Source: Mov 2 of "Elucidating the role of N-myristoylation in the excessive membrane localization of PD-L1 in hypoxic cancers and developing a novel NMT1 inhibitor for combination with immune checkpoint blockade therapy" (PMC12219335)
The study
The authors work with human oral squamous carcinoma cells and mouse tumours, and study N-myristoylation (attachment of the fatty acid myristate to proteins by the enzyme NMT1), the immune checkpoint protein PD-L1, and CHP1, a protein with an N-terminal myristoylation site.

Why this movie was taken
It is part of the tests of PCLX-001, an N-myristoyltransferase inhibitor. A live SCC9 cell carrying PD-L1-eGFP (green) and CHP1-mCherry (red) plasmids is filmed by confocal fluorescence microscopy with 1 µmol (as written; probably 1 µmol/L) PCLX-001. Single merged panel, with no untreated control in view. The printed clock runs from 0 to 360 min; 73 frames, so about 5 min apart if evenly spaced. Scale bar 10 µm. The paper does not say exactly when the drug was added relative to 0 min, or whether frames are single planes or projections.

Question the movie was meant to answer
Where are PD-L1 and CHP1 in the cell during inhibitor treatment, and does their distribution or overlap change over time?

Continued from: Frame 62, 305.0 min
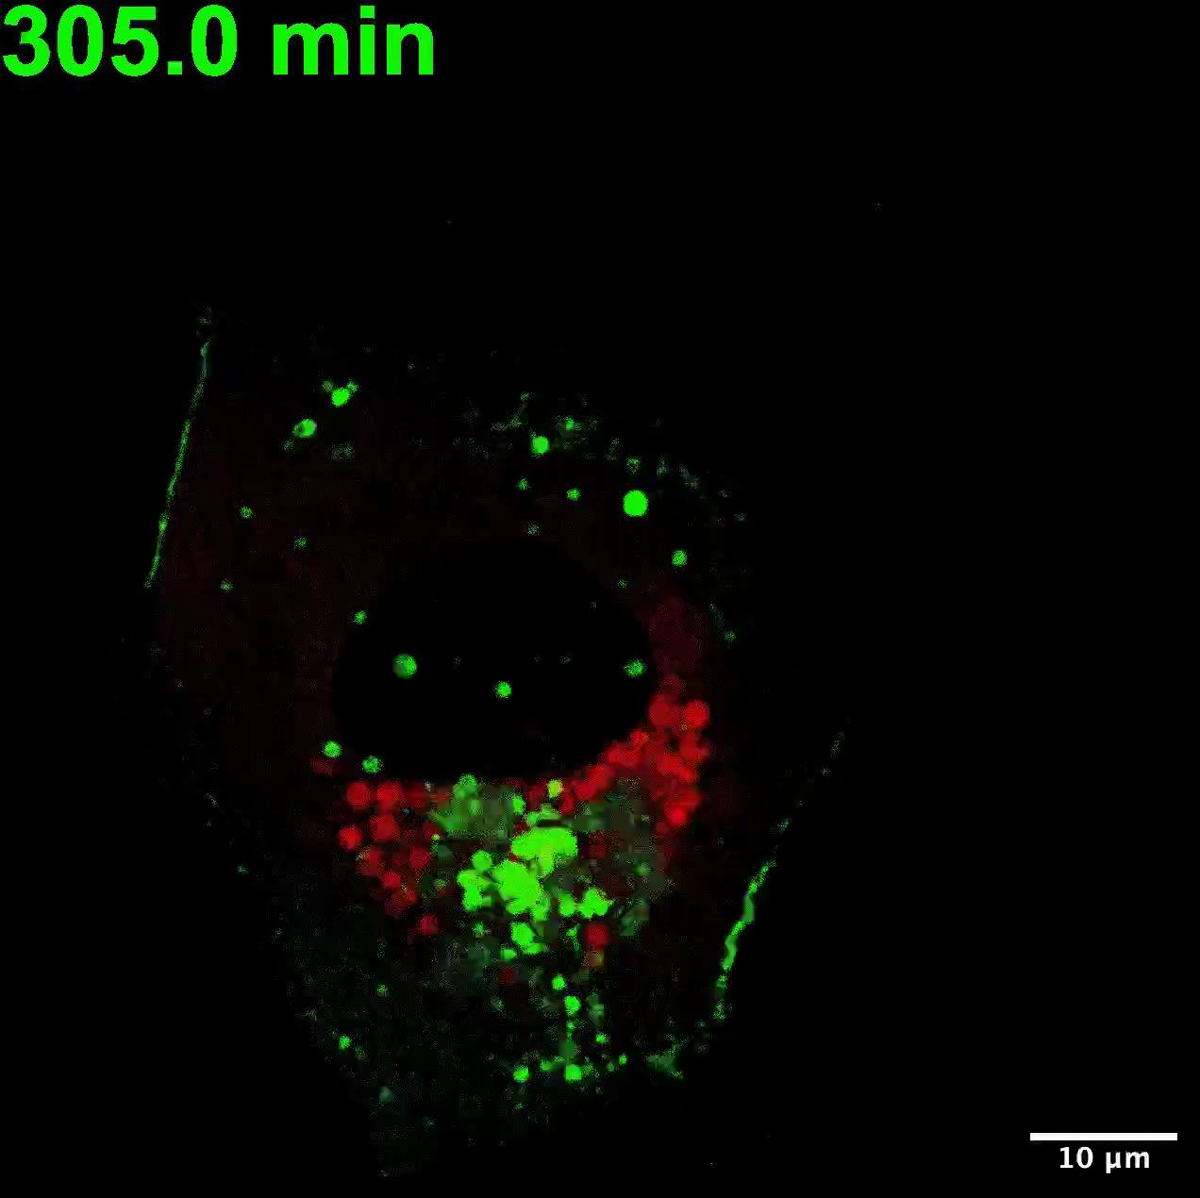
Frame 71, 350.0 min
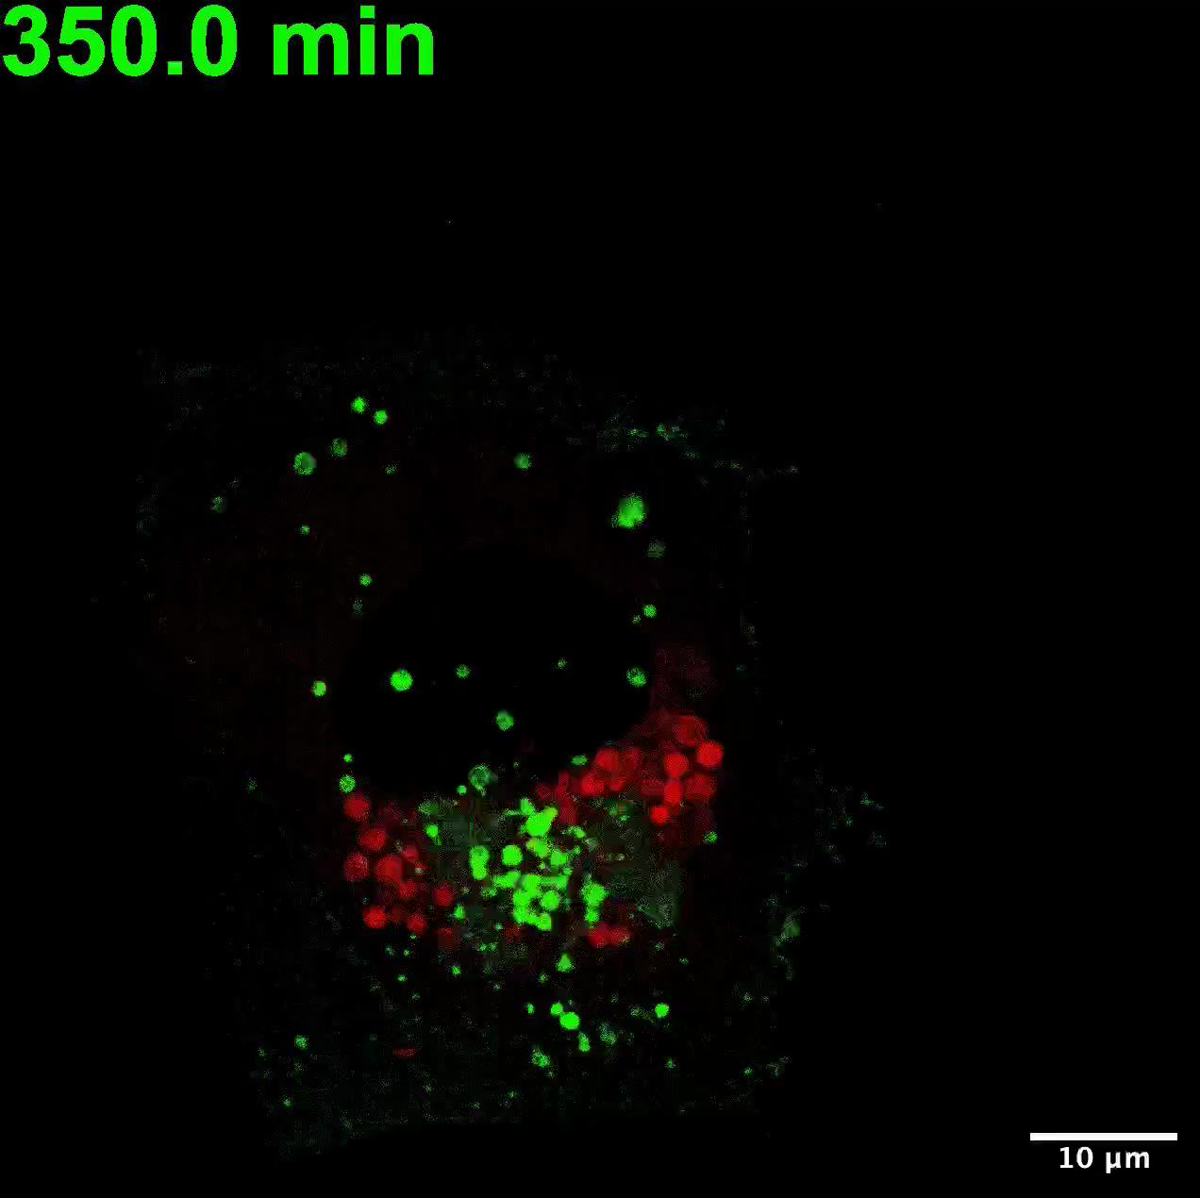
The cell loses PD-L1 signal both at its surface and inside while it broadens its narrow tip into a wide, thin front and its core stops advancing. From 305 to 350 min total PD-L1 falls by more than a quarter, to about half its 250 min level, yet the CHP1 bodies end near their 250 min brightness. Bleaching alone fits poorly, since PD-L1 was nearly steady from 75 to 250 min. Lysosomal degradation, release, or cell material leaving the focal plane could explain it.

The dense PD-L1 masses open from 320 min, and by 350 min they are mostly separate round carriers about 1 to 1.5 µm across. This fits earlier clumps being largely docked endosomes rather than one fused compartment. More carriers gather near the tip by 320 to 330 min, then scatter or draw back by 350 min.

The thick PD-L1 line opposite the straight edge lasts to 320 min, thins by 330 and becomes ragged spots as that margin spreads about 4 µm. The line beside the nucleus also fades. Flattening of tall or folded edges probably contributes, but because internal PD-L1 falls too, simple transfer from surface to carriers does not account for the loss.

Beyond the nucleus, the large carrier loses its round shape from 330 min and dims, perhaps through tubulation or focus. CHP1 still flanks the core in two groups of rounded bodies. The double-labelled body on the tip side moves against a CHP1 neighbour by 340 to 345 min and keeps only a trace of PD-L1, so overlap does not increase.

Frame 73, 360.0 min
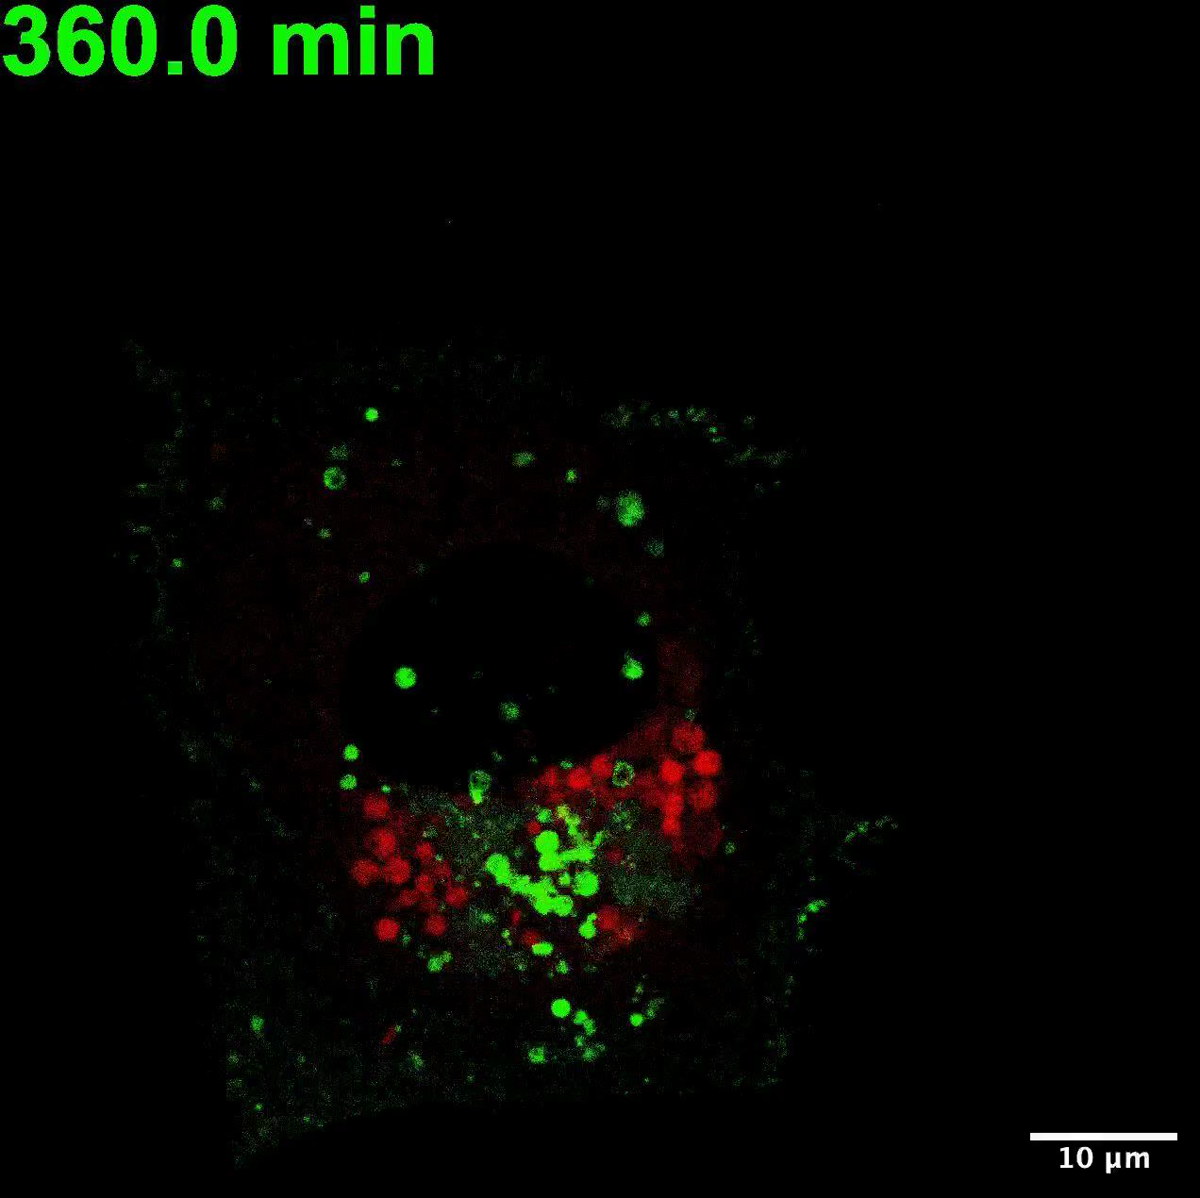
The cell gathers its loosened PD-L1 carriers again: they pack closely by 355 min and join into a branched chain by 360 min. After so many reversals, docking is likelier than fusion. A hollow PD-L1 vesicle appears among the CHP1 bodies of the larger group at 355 min and stays. PD-L1 marks its rim without evident CHP1, so even close contact has not mixed them. Another hollow vesicle, at the nuclear margin, has a bright carrier against it by 360 min, perhaps docked.

PD-L1 briefly forms a dotted line along the straight-edge side at 355 min, while faint lamella widens the tip's corner by about 3 µm. That return, without matching transport, shows focus and membrane folding still affect how much surface PD-L1 is seen.

CHP1 still flanks the core, with only a few small mixed spots. Over six hours, organelles moved and regrouped, overlap fell rather than rose, and PD-L1 ended at about half its 250 min signal while CHP1 bodies kept theirs. That is the direction expected if the inhibitor promotes PD-L1 loss, but without an untreated cell neither the fall nor the movement can be assigned to PCLX-001.

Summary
This carcinoma cell cycles PD-L1 between its surface and internal carriers, while CHP1 sits mainly in rounded bodies, probably lysosomes or late endosomes. At 0 min both lie beside the nucleus, intermingled but mostly distinct, with faint cytosolic CHP1. By 50 to 75 min, CHP1 bodies ring a PD-L1 core containing a Golgi-like meshwork; from about 135 min they mostly flank it. Between 140 and 155 min, one outlying body runs back to the cluster, probably on microtubules. PD-L1 clumps repeatedly form and disperse, indicating docking more than fusion; carriers beyond the nucleus join at 180 to 190 and 255 to 265 min, but their final size does not prove fusion. Nucleus and core first retreat about 7 µm as the narrow tip withdraws (25 to 100 min), then advance about 12 µm as it spreads again (180 to 305 min), and that end becomes a broad front by 350 min. Surface PD-L1 is strongest from about 200 to 250 min, breaks along the long edge by 265 min and is patchy at 360 min. Total PD-L1 signal, nearly steady from 75 to 250 min, then halves, first at the edge and later inside, while CHP1 bodies keep their brightness.

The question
The movie answers partly. It shows location: PD-L1 occupies the surface, scattered carriers and a juxtanuclear core, while CHP1 occupies bodies around that core (60, 190 and 360 min). Distribution changes: an intermingled cluster becomes a ring, then flanking groups, and PD-L1 ends dimmer and patchier. Overlap falls: PD-L1-positive signal covers over a third of the CHP1 area at 0 min, mostly as expected from crowding, and only a few percent by 360 min. Double-labelled bodies are few, and the clearest one (190 to 255 min) becomes nearly pure PD-L1 once it leaves the CHP1 group. Acid quenching of eGFP or falling PD-L1 could hide some overlap, and stacking in depth could mimic it. The movie cannot attribute any change to PCLX-001: drug timing is unknown, there is one cell, and the paper's companion file (Supplementary Material 10) as supplied is the same footage, so it offers no control.

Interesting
1. PD-L1 falls by about half after 250 min while CHP1 bodies stay bright. Edge signal drops first (250 to 285 min) without a matching internal rise. Lysosomal degradation or release is possible; cell flattening and focus also fit. The fall is fairly certain, its cause uncertain. Cytosolic CHP1 also fades, but in step with the faint PD-L1 background there, so it is no sign of CHP1 leaving membranes. Image z-stacks of treated and vehicle cells with lysosome inhibition, and a CHP1-G2A mutant.

2. Scattered PD-L1 carriers become fewer and coarser by 75 to 100 min, and hollow vesicles appear from 215 min. Endosome clustering, enlargement or impaired recycling could cause this; moderate confidence in the early coarsening, low in the cause, since the detected areas shrink again as PD-L1 dims. Track carriers in 3D with EEA1, Rab11 and LAMP1 markers, and measure PD-L1 recycling.

3. Nucleus and core retreat with the tip and then advance with it, the core staying on the tip side. Pulling by the cytoskeleton as the cell repolarises could do this. The reversal is fairly certain, the polarity reading tentative. Label centrosome and actin, fix positions against substrate beads, and perturb dynein or myosin II.

